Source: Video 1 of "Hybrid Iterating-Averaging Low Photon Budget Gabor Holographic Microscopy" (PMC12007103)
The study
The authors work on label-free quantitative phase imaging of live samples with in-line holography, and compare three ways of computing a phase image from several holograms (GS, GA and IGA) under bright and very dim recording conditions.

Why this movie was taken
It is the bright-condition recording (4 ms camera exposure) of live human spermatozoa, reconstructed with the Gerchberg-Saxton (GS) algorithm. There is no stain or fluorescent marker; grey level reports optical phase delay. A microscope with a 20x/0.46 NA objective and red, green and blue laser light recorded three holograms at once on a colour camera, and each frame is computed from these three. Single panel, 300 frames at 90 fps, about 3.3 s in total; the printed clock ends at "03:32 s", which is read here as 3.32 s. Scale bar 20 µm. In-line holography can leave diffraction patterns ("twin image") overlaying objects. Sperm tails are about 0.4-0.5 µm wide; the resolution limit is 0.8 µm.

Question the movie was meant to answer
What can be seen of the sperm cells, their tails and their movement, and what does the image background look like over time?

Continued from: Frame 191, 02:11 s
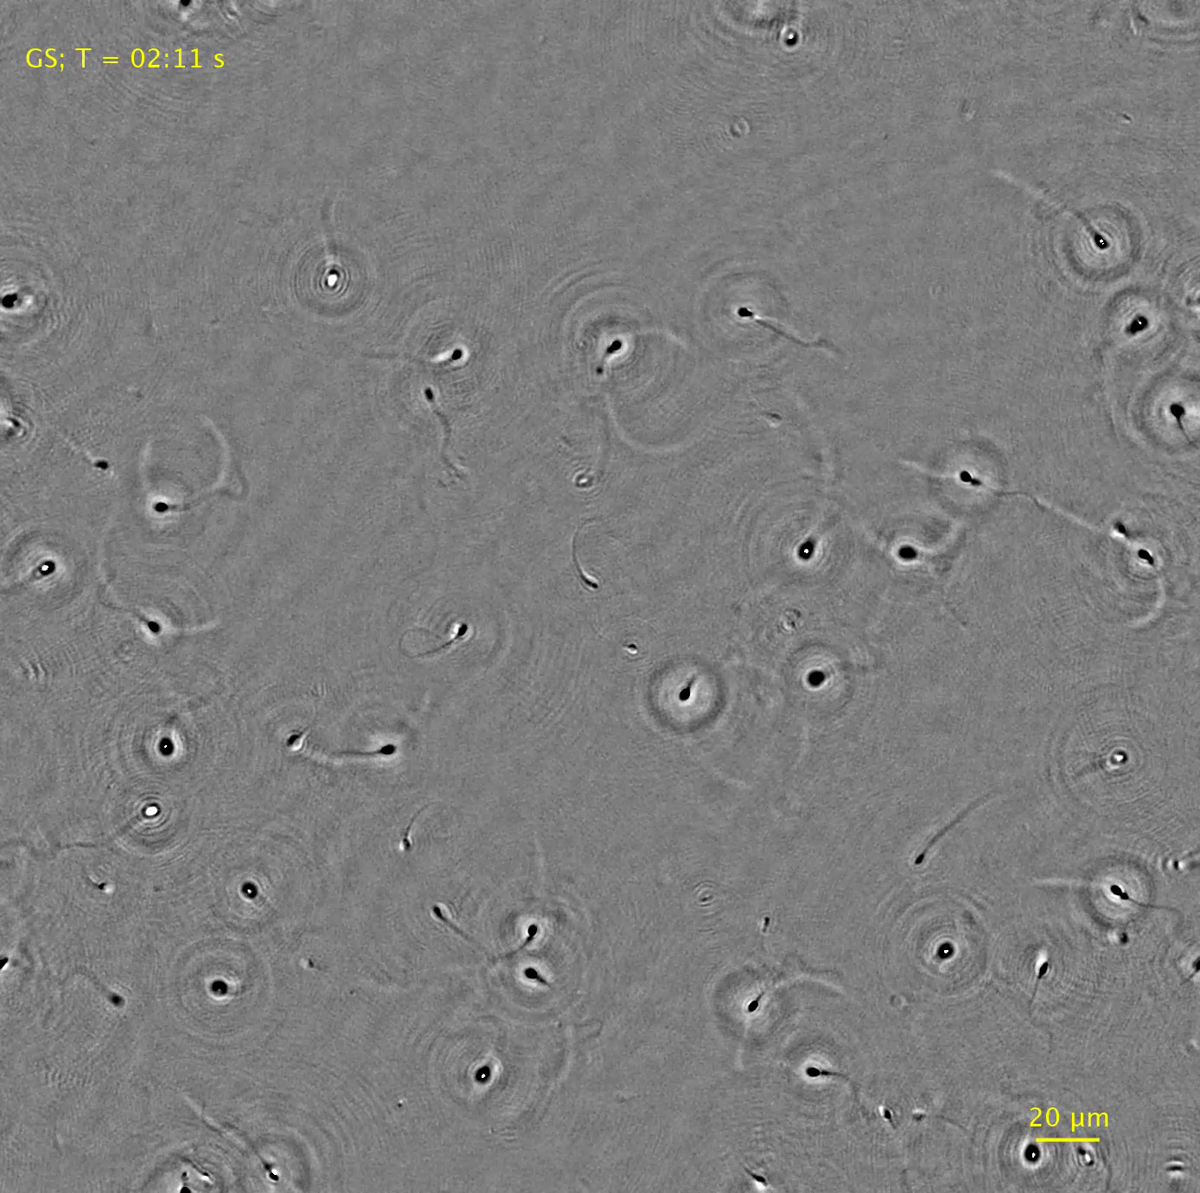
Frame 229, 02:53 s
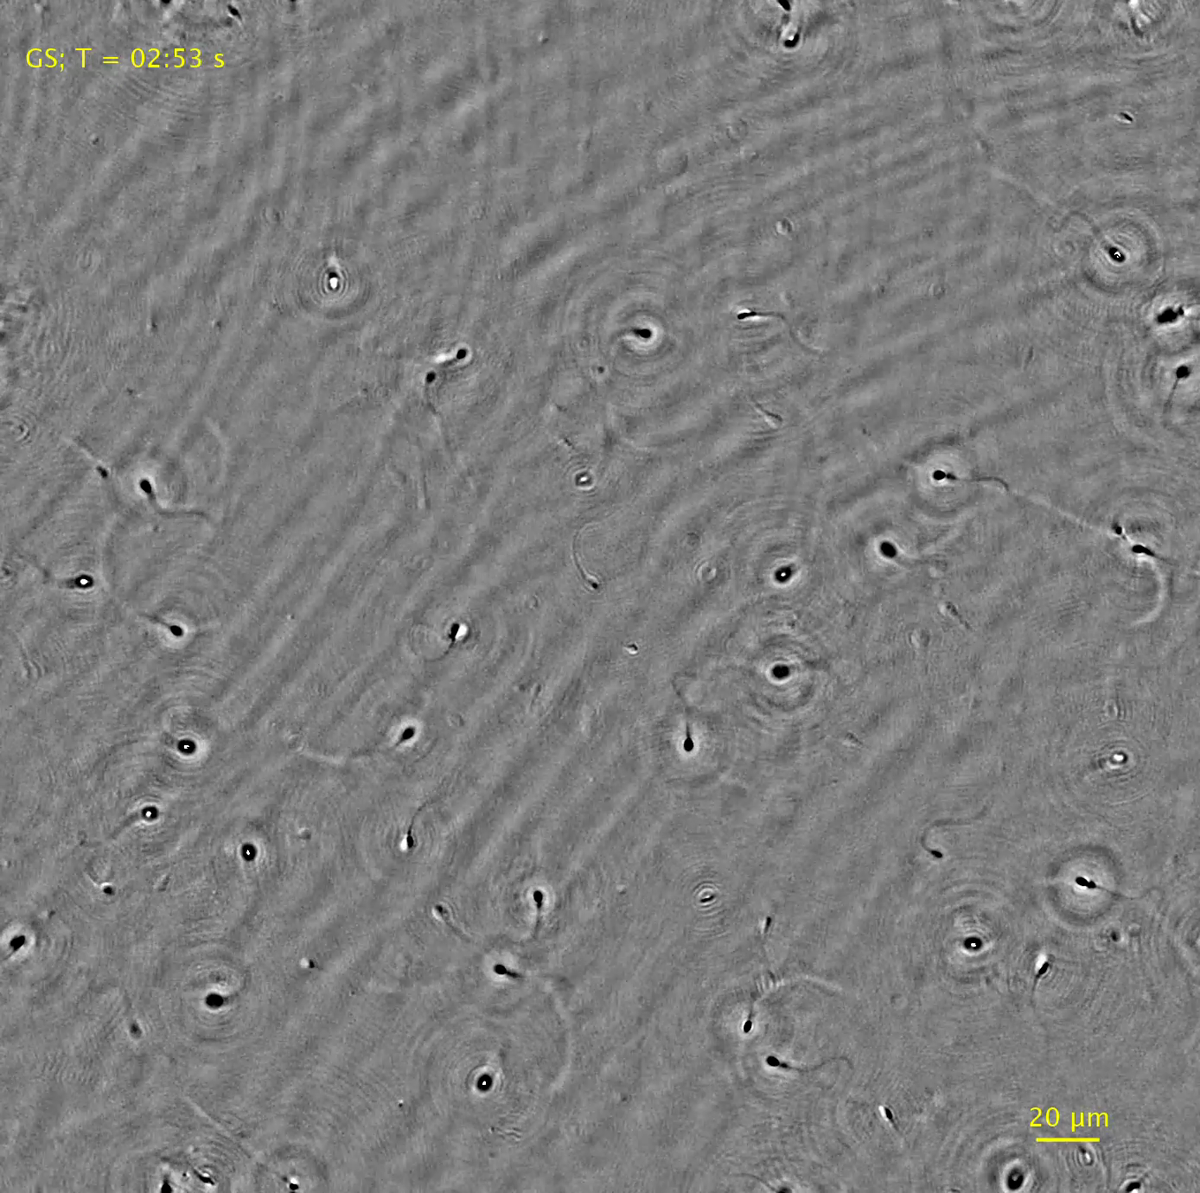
The circling sperm keep both their turning sense and their power. The fast cell right of centre covers about 15-16 µm (about 37 µm/s) as its heading swings from down-left to about straight down, still counterclockwise, while the central and left-side cells add about 10 and 8 µm clockwise. The two lower-central swimmers move apart to about 25 µm without obvious deflection. In the upper left, a swimmer that has been heading toward a fixed head reaches to about 12 µm from it, its beating flagellum trailing below.

The best-resolved beat belongs to a right-hand swimmer that advances about 8 µm along its pale track. Its flagellum forms a deep bend on one side, then by 2.39 s on the other, as expected if dynein activity alternates across the axoneme; the sampling here still gives no beat frequency.

At the lower right, the straightened tail hooks again, but the head swings about 5 µm sideways, so not all of its movement is forward progress.

The upper-central head returns to a thin bar by about 2.26 s, so the change I described as lasting was reversible, probably rolling or tilting.

Stronger background bands now obscure faint tails, so tail disappearance alone does not indicate lost motility.

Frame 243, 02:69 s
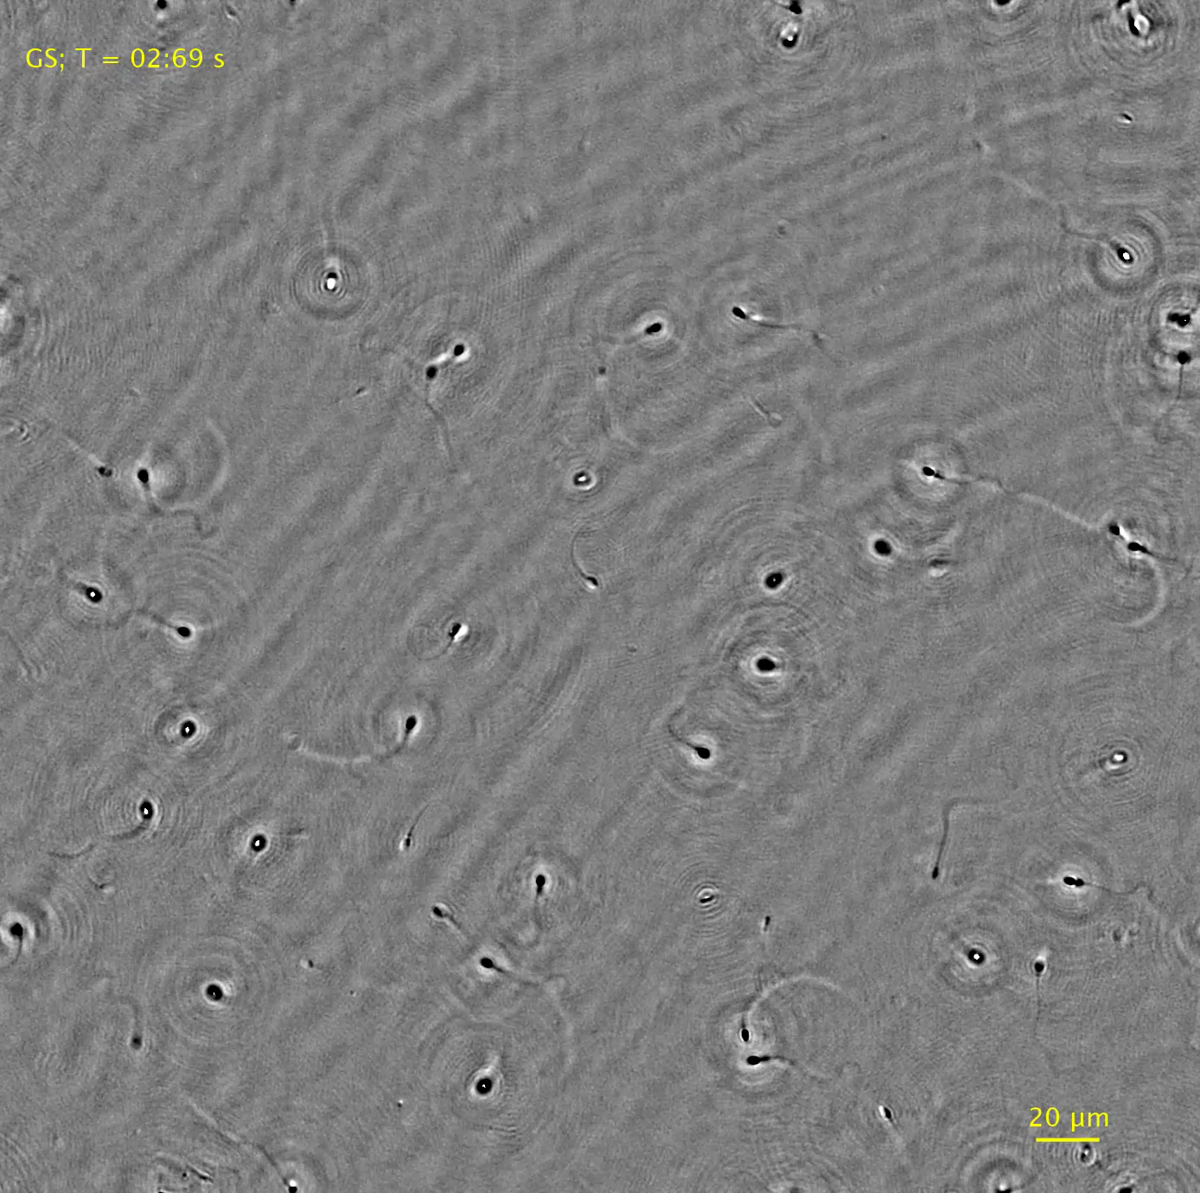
The sperm keep beating through this shorter, 0.16 s interval, and the turning biases persist. The fast cell right of centre adds about 6 µm (36 µm/s) as its heading swings from straight down to down-right, still counterclockwise, though its head also wobbles from side to side, probably with the beat. The central sperm adds about 3-4 µm clockwise.

The hooked cell at the lower right stays bent until about 2.61 s, then most of its tail straightens within 0.08 s while the head moves roughly 6 µm forward. This looks like a power-producing stroke: a dynein-driven bend relaxing toward the tip and pushing the head ahead. Its large bends recur far more slowly than the roughly 20 Hz measured in tethered human sperm at 37 °C (PMC5680276), so its beat is probably abnormal.

Two swimmers on the lower-central arc close to about 9 µm without visible deflection. Several looped cells stay fixed.

The bands clear by 2.56 s, revealing faint tails again, then return by 2.69 s; motility is unaffected.

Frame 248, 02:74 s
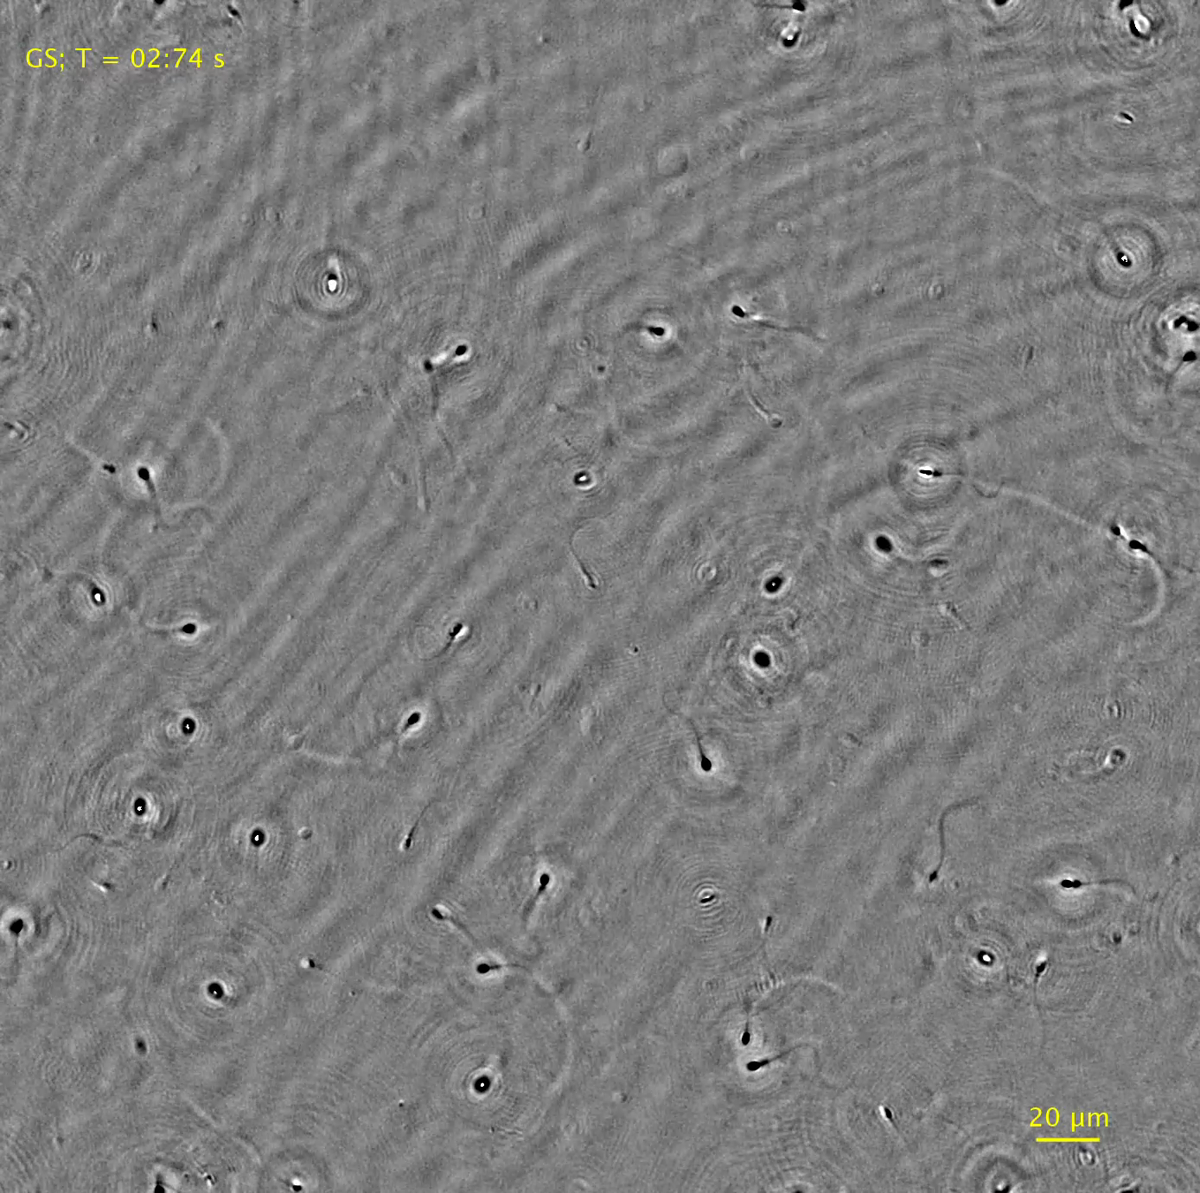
The swimmers go through part of a single beat here, and their dynein-driven flagella rock the heads more than they advance the cells. The fast cell right of centre shows this best: over 0.05 s its head shifts about 3.5 µm and its axis rotates from down-right to nearly straight down, while the flagellum behind straightens near the head and keeps its bend farther out. That fits a bend travelling tipward, with the head yawing against it. If this is roughly half a cycle, the beat is near 10 Hz, but no full cycle is covered. The rotation is clockwise, so the down-right heading I counted as counterclockwise turning was at least partly wobble.

Several lower swimmers also swing their head-tail axes while moving only 1-2 µm. One looped central cell straightens its proximal flagellum with its head fixed, so it is active and probably tethered. The hooked lower-right cell begins to bend again.

Bands and small spots intensify abruptly in the last frame, too suddenly to be arriving particles.

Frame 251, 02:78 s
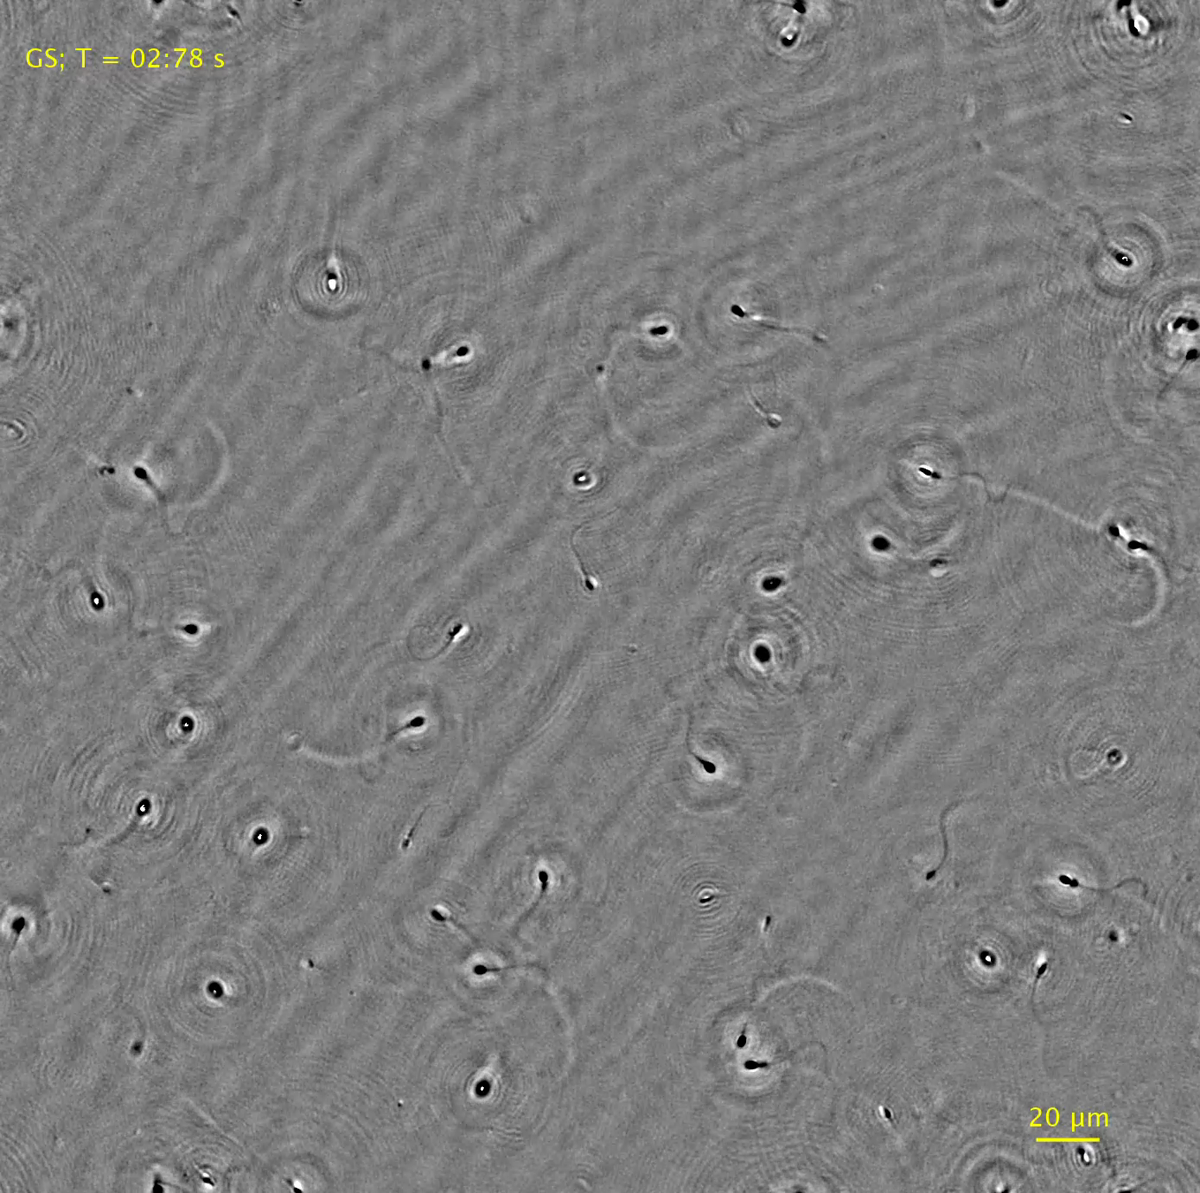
The fast sperm right of centre appears to complete one beat cycle. In 0.04 s its head swings from nearly straight down back to down-right while moving less than 2 µm, and a new bend has formed just behind the head. The swing is progressive, and the heading now resembles the one at 2.69 s. One head oscillation therefore takes about 0.09 s, or roughly 11 Hz, matching my earlier half-cycle guess but below the roughly 20 Hz measured in tethered human sperm at 37 °C (PMC5680276). This is one cycle in one cell. The reversal probably reflects dynein activity switching sides of the axoneme.

Several other swimmers yaw by similar amounts with only 1-2 µm of displacement, including two at the lower centre and the left-side circler. The swimmer at the far lower right also forms a sharper bend partway along its flagellum. The hooked cell keeps rebending slowly, while the ringed upper-left head stays fixed.

Bands vanish at 2.76 s and return. Below the paired upper-left heads, a flagellum trails from the swimmer that has come alongside the fixed head; a separate straight line there flickers in place, so it is not a beating tail.

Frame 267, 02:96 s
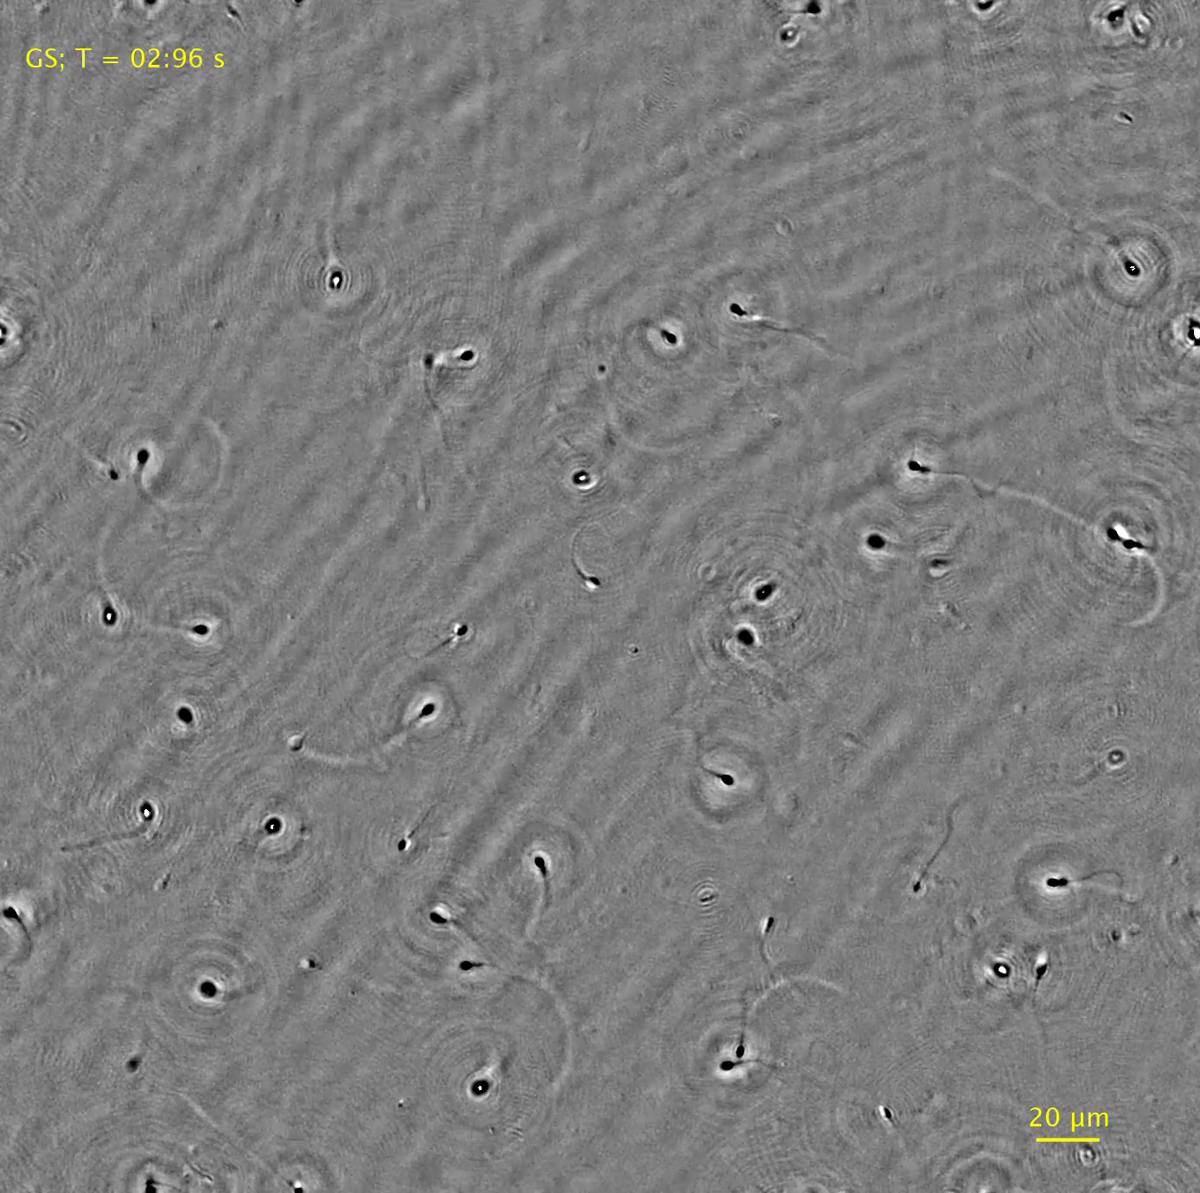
The fast sperm right of centre sustains its beat, strengthening the single-cycle estimate. Its head axis is steep near 2.83 and 2.92 s and shallow near 2.87 and 2.96 s, so each swing again takes about 0.09 s (roughly 11 Hz), probably as dynein activity alternates between sides of the axoneme. Two such cycles carry it about 7 µm (40 µm/s).

The looped central cell bends, straightens and rebends its flagellum over about 0.1 s with its head fixed. Its motor therefore runs at a similar rate, and tethering, rather than weak beating, probably stops its progress.

The hooked lower-right tail straightens again by 2.92-2.96 s while its head advances about 6 µm. With the previous stroke, that suggests a repeat time near 0.3 s, several times slower than the fast cell.

At the lower centre, one sperm moves about 9 µm leftward across the front of its neighbour, their heads now about 6 µm apart, without obvious deflection. Bands fade and return without altering motility.

